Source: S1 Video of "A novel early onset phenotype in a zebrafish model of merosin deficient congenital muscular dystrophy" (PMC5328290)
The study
The authors compare the earliest motor behaviour, spontaneous coiling, in candyfloss (caf, lama2-/-) embryos, a model of this muscle disease, and in their wild-type siblings. They look for a readout usable in drug screens. Coils are counted under a stereomicroscope, either inside the chorion (30 s) or for 15 s immediately after the chorion is removed by hand with forceps. A full coil means the tail curves around the trunk and touches the head; an attempt that falls short is a partial coil.

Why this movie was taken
It is the wild-type example (in this paper lama2+/+ or lama2+/-) at 24 hours post fertilization. It is a single view of one unlabelled embryo in ordinary light, with no fluorescent marker. The caption says dechorionated, but the first frame shows the embryo still inside its round chorion and the last shows it free, so removal may be included. Frame interval, playback speed and scale are not given.

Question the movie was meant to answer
How does a wild-type embryo of this age move around the time of dechorionation, how often, and how completely does its body bend?

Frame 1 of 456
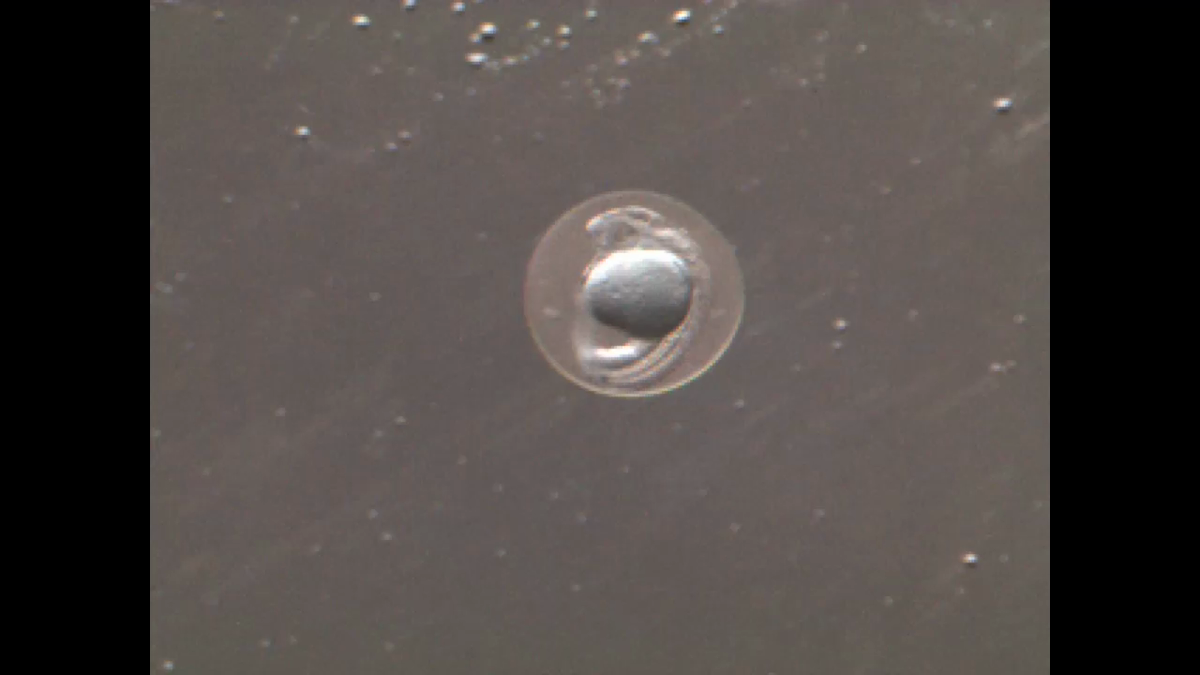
This one-day-old zebrafish embryo has a motor system that is only just starting to work. It lies inside its chorion, the clear round envelope, with head, trunk and tail wrapped around the large yolk that feeds it. The lines running along the trunk and tail fit the notochord and the muscle on either side of it, though single somites are not resolved.

In other work at this age, coiling arises in the spinal cord. Electrically coupled interneurons and motor neurons depolarize periodically without needing the brain, and motor neurons then release acetylcholine onto muscle. One side shortens and the tail is thrown around the trunk, usually with left and right alternating. For that shortening to bend the body, muscle fibres must pull on the sheets between somites; laminin-α2, missing in caf mutants, helps anchor them there. This sibling has at least one working copy, so it shows what intact muscle attachment allows, and removing the chorion will test it with free space and a strong touch.

Right now the embryo is still enclosed, its tail following the inner wall of the chorion. That curve is probably the resting posture imposed by yolk and chorion, since one still frame cannot distinguish it from a contraction.

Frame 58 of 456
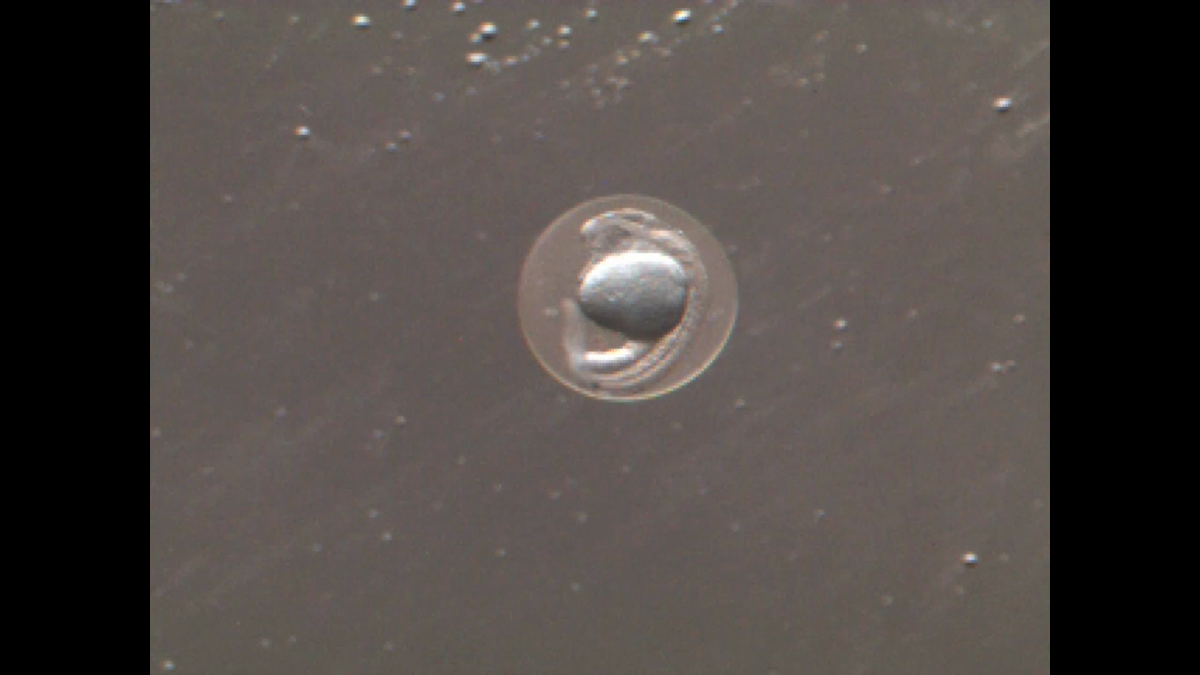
The embryo is rocking together with its chorion here, and no axial muscle contraction is visible. Head, yolk, tail and chorion rim swing to and fro in step, once about every 15 frames, and each swing is smaller than the one before. A body settling in its fluid-filled envelope after a nudge would move this way. What started the swing is not seen; handling of the dish is a reasonable guess.

The tail seems to leave the yolk and tuck back against it, and the yolk looks rounder each time the tail is tucked. Both changes follow the same rhythm, so they probably come from the whole embryo tipping toward and away from the viewer. A coil should instead arrive abruptly, bend the tail relative to the head, and not shrink smoothly from one swing to the next.

The motor system is therefore quiet or too weak to see so far. The tail does not reach the head, and neither a full nor a partial coil can be scored. The curve around the yolk looks like the resting posture.

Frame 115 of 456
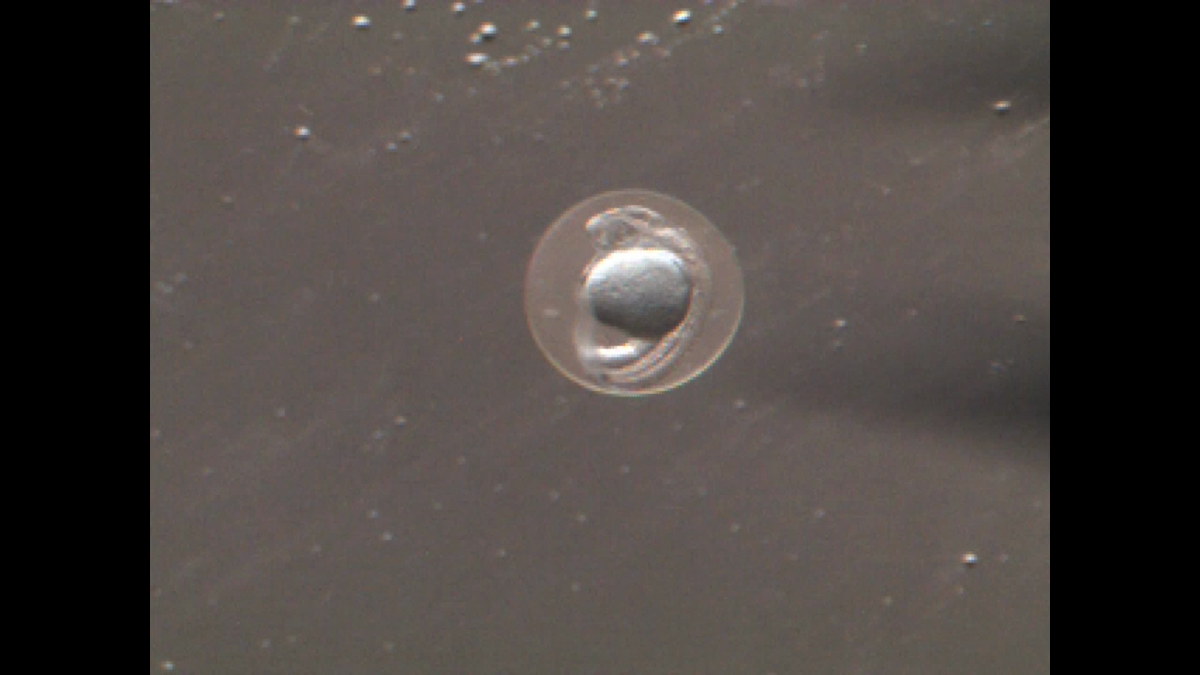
The embryo still shows no coil, and its rocking with the chorion is dying away. The same two views return on the same rhythm of about 15 frames: the tail apparently held out from the yolk, and the body tipped with the yolk rounder and the tail tucked, where it is now. The yolk's travel has fallen to roughly a quarter of its first swings, as fluid drag would damp a passive tilt. A spinal circuit firing in bursts would not be expected to fade so smoothly, or to move head, tail and envelope in one phase.

Absence of coiling for this long is compatible with a healthy embryo at this age, whose coils come intermittently, but without a frame interval the length of the quiet cannot be compared with published rates. It says nothing about muscle attachment, because no visible contraction has tested it.

Blurred dark shapes, probably forceps above the focal plane, now approach but do not visibly touch the chorion. From here, water disturbance and touch could add sensory drive.

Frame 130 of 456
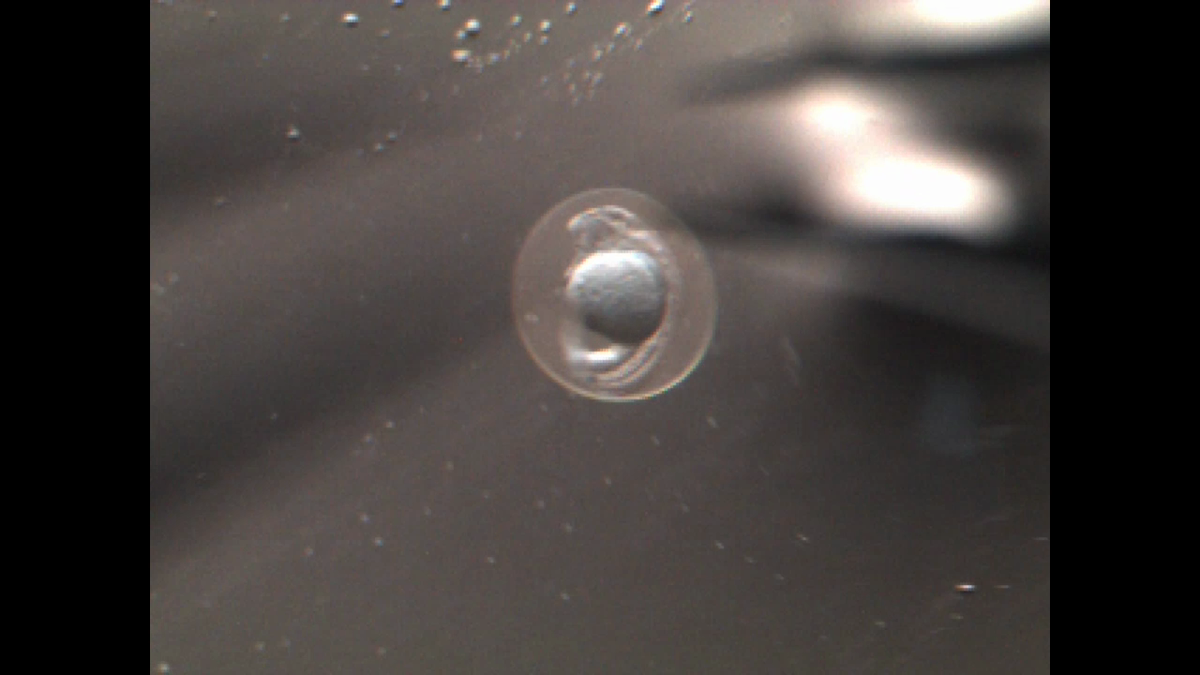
The embryo makes no visible coil over this interval. Its last faint rocking fades, and head, trunk and tail keep the tucked posture around the yolk, so the axial muscle still gives no sign of a burst. Such quiet fits a spinal circuit that fires only intermittently, but with no known frame interval its length cannot be compared with published coiling rates.

The forceps now reach the water surface beside the chorion. Chorion and yolk look narrower, but the surrounding particles shift and smear at the same moment, so the bent water surface probably distorts the view and this is not a body contraction or a squeezed chorion.

The chorion still looks intact. In other work, embryos of this age already answer touch with a coil, triggered by sensory neurons such as Rohon-Beard cells (PMC4179717). No such response is visible yet, probably because the chorion still keeps the forceps from the skin.

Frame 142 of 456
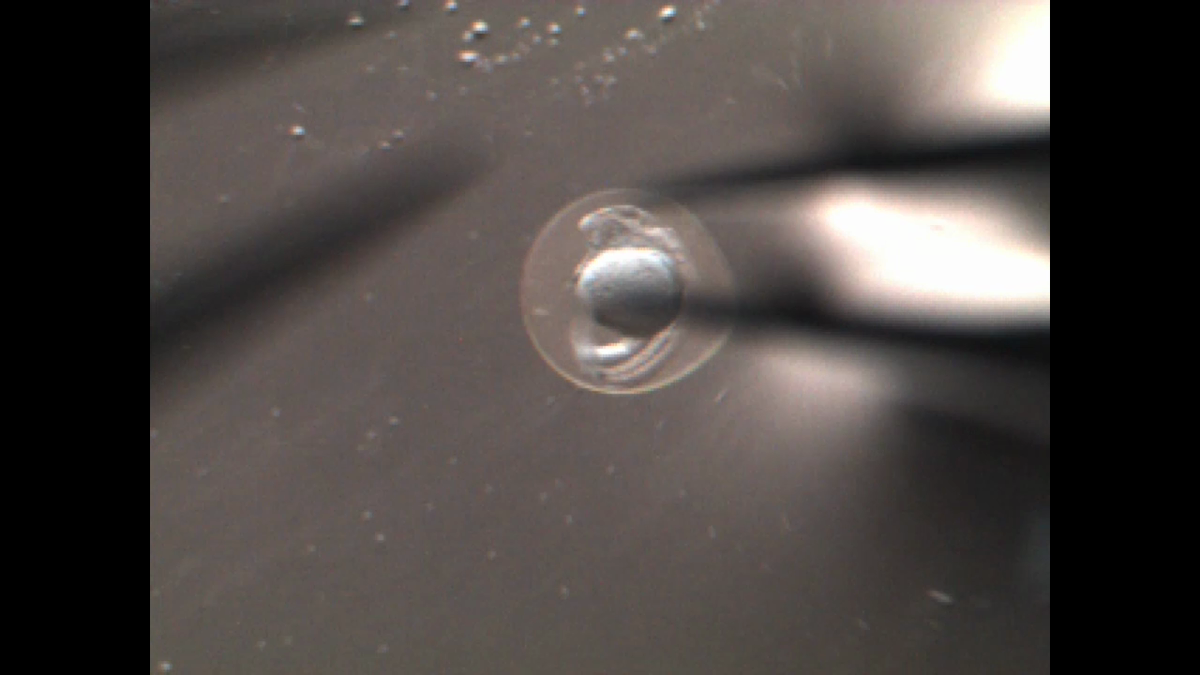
The embryo stays quiet as the forceps close in, with no coil visible. Head, yolk and tail shift slightly together with the chorion, and the tail keeps its tuck against the yolk, so the envelope is probably being nudged or the view displaced by the bent water surface. An axial muscle contraction should instead change the tail's position relative to the yolk. The yolk's flatter outline late in this interval is likewise weak evidence of real deformation, because a blurred prong lies over its edge.

The chorion remains closed, with one prong crossing its rim near the head and the other overlying the yolk side. Whether they grip it or still hover above is unclear. The continued quiet means that any mechanical stimulus so far has not produced a visible motor response. Probably little force reaches the skin's sensory endings through the chorion and its fluid, though a chance pause between spontaneous bursts would look the same.

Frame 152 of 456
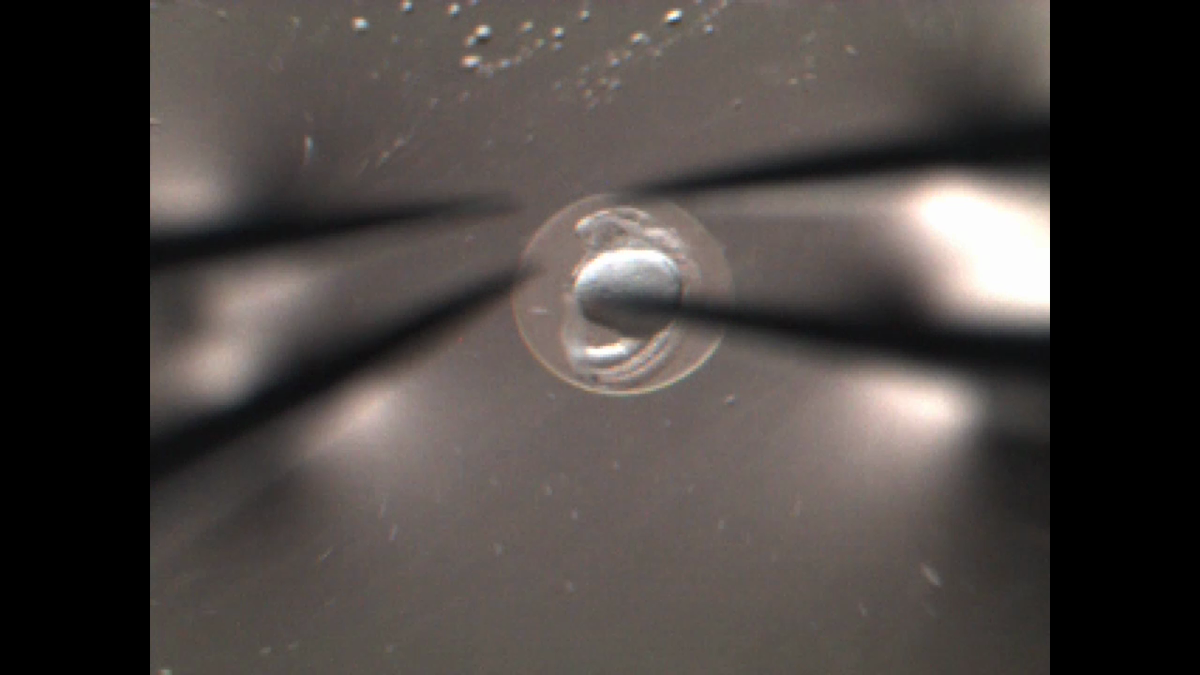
The embryo still makes no visible coil. Its tail keeps the same tuck against the yolk as a second pair of forceps arrives from the opposite side, one prong reaching the chorion's rim. Chorion and yolk look narrower as these forceps come in, then regain nearly their earlier width without any tail swing. That supports bent water at the surface, rather than muscle contraction or a lasting squeeze, as the cause of the changing outlines.

The chorion remains closed, and no prong clearly grips it. This acellular protein coat is still tough at one day because, in other work, the hatching gland releases the enzymes that digest it only later, around the second to third day. Freeing the embryo now therefore probably needs pulling from two sides. The continued quiet matches the lack of coils before the forceps arrived, but cannot separate a shielded skin from a spinal circuit simply between bursts.

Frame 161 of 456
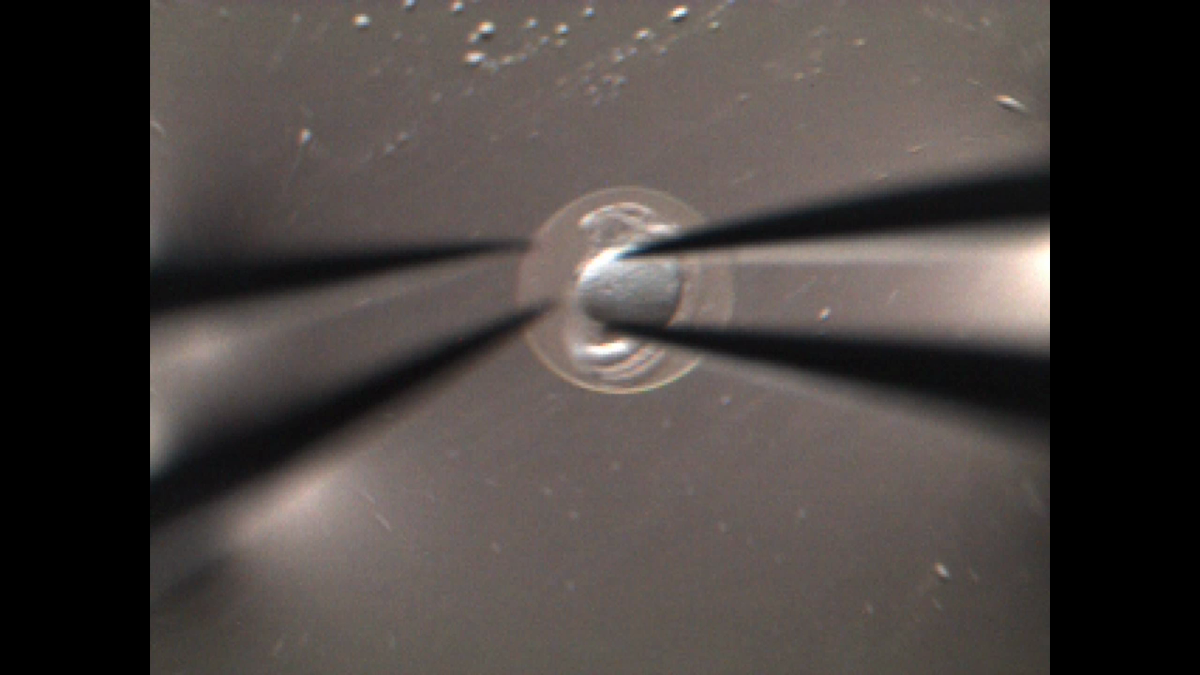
The embryo still produces no visible coil, although both pairs of forceps are now over or beside its chorion. Its tail keeps the same tuck below the yolk and shows no out-and-back swing, so the axial muscle gives no sign of a strong burst. Slight changes in the outlines of head and yolk come as prongs pass over them, and are not good evidence of bending.

The chorion stays round and closed. The prongs crossing the yolk look sharper than before, so they are probably descending toward the embryo's level, but the wall is not dented where they cross it and the yolk does not bulge. Overlap in this view therefore does not show that they press on the embryo. The fluid-filled space under the chorion probably still keeps touch from the skin. Continued quiet thus says little about touch sensitivity or muscle strength; a fair test needs the chorion opened.

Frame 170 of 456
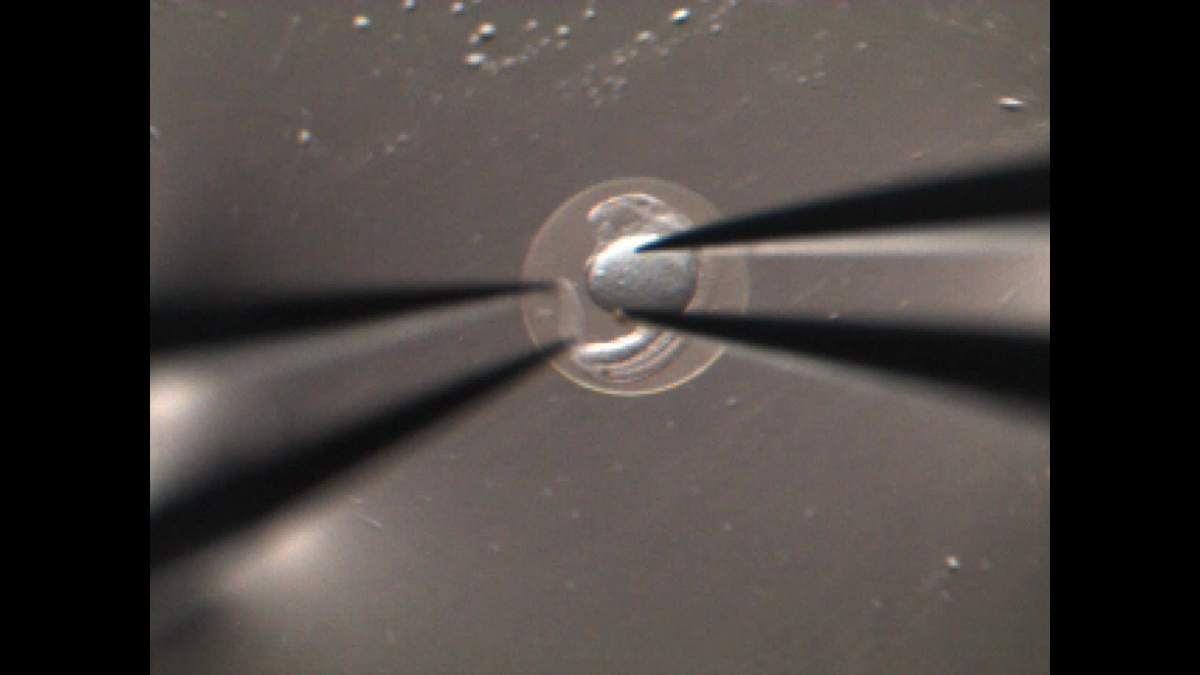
The embryo's tail changes position within the chorion for the first time other than by rocking. The pale strip continuing from the lower body, probably the thin tail end, comes into view apart from the yolk and stands out toward the chorion wall, while the yolk and head shift away from it and a gap opens between them. The change builds over about four frames and is then held, with no sharp swing and no return.

A coil should be abrupt and then relax, so passive tipping is the likelier cause: prongs are sliding in over both sides and could push the chorion, stir its fluid or displace the embryo. A weak, sustained contraction, spontaneous or evoked by the forceps, remains possible. Whichever acted, the tail does not reach the head, and no full coil is seen.

The strip now lies between the prong tips on that side. A pinched fold of chorion could look similar, though the rim stays round and shows no tear.

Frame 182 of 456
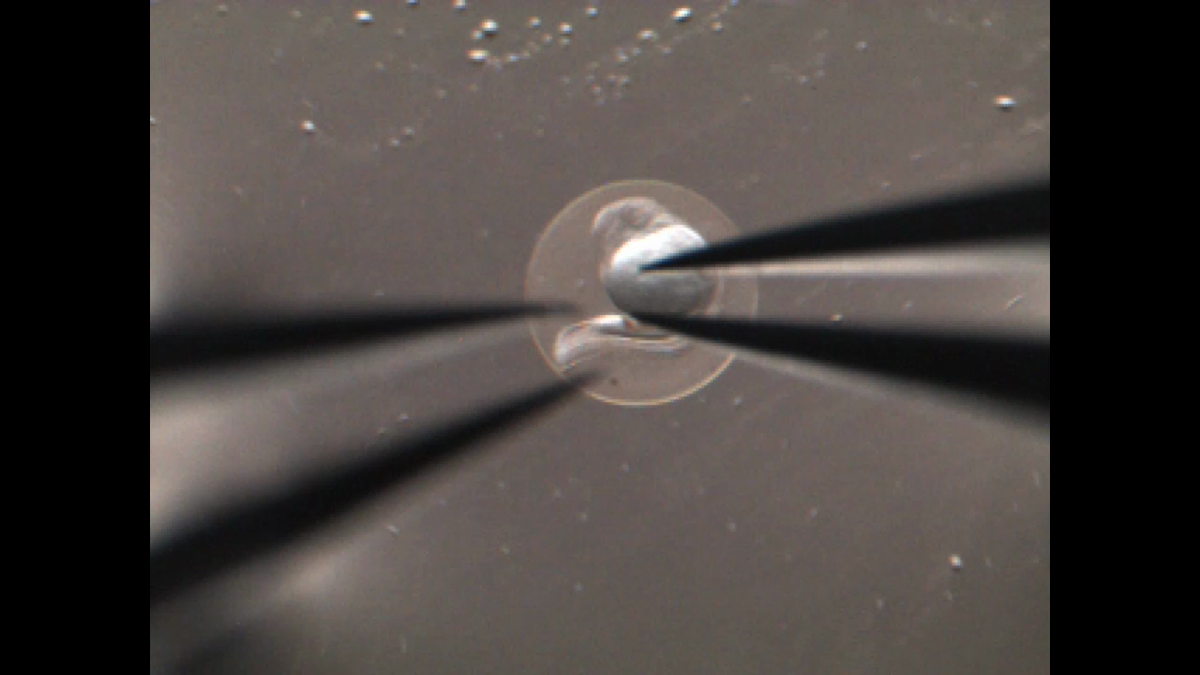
The embryo makes its first clearly active body movement inside the still closed chorion. It first holds the tail-out posture, with the thin tail end near the wall and a gap beside the yolk. Then, within about two frames at the end of the interval, the tail blurs, trunk and tail draw in under the yolk, a space opens between the tail and the wall, and the yolk turns, looking rounder.

The chorion and prongs hardly move during that step, and a dark speck on the chorion stays behind as the tail leaves it, so axial muscle contraction is a better explanation than passive pushing. Shortening on one side would bend the trunk, and its reaction would roll the head and yolk. The tail now looks short and blunt, probably because its end points partly toward or away from the viewer. It does not visibly reach the head, so this is at most a partial coil.

The pale strip stayed continuous with the body as the prongs drifted, supporting tail rather than pinched chorion. Whether the burst was spontaneous or evoked by the forceps remains open.

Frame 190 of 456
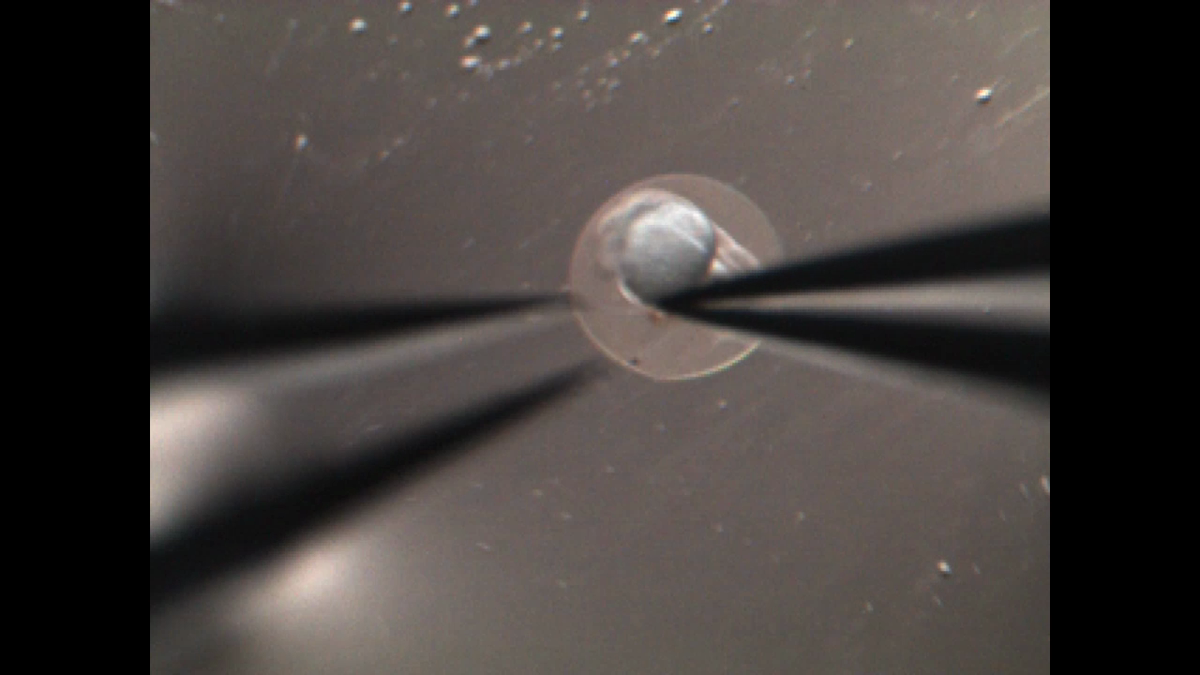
The embryo turns strongly inside its closed chorion, in two steps. The head is already swinging beside the yolk while the forceps on the yolk side are still open, so the first step carries on the movement already under way. Those prongs then close. Within about a frame of closure the whole body blurs, the tail leaves its place below the yolk, and the yolk ends up rounder, probably facing the viewer. Pale streaks, probably trunk or tail, now lie on the opposite side of the yolk, partly hidden by a prong.

The closure therefore cannot have triggered the first step. The second could be a touch-evoked coil, with pressure through the chorion exciting skin sensory neurons. It could equally be the second half of a spontaneous pair, since in other work double coils, one bend to each side, appear at about this age (PMC8492062). The prongs could also have rolled the embryo passively. Because the tail end is hidden and contact with the head cannot be seen, this cannot be scored as a full coil.

The chorion also moves relative to nearby particles, so the forceps probably push or have pinched it. Its rim shows no tear, so the embryo is not yet free.

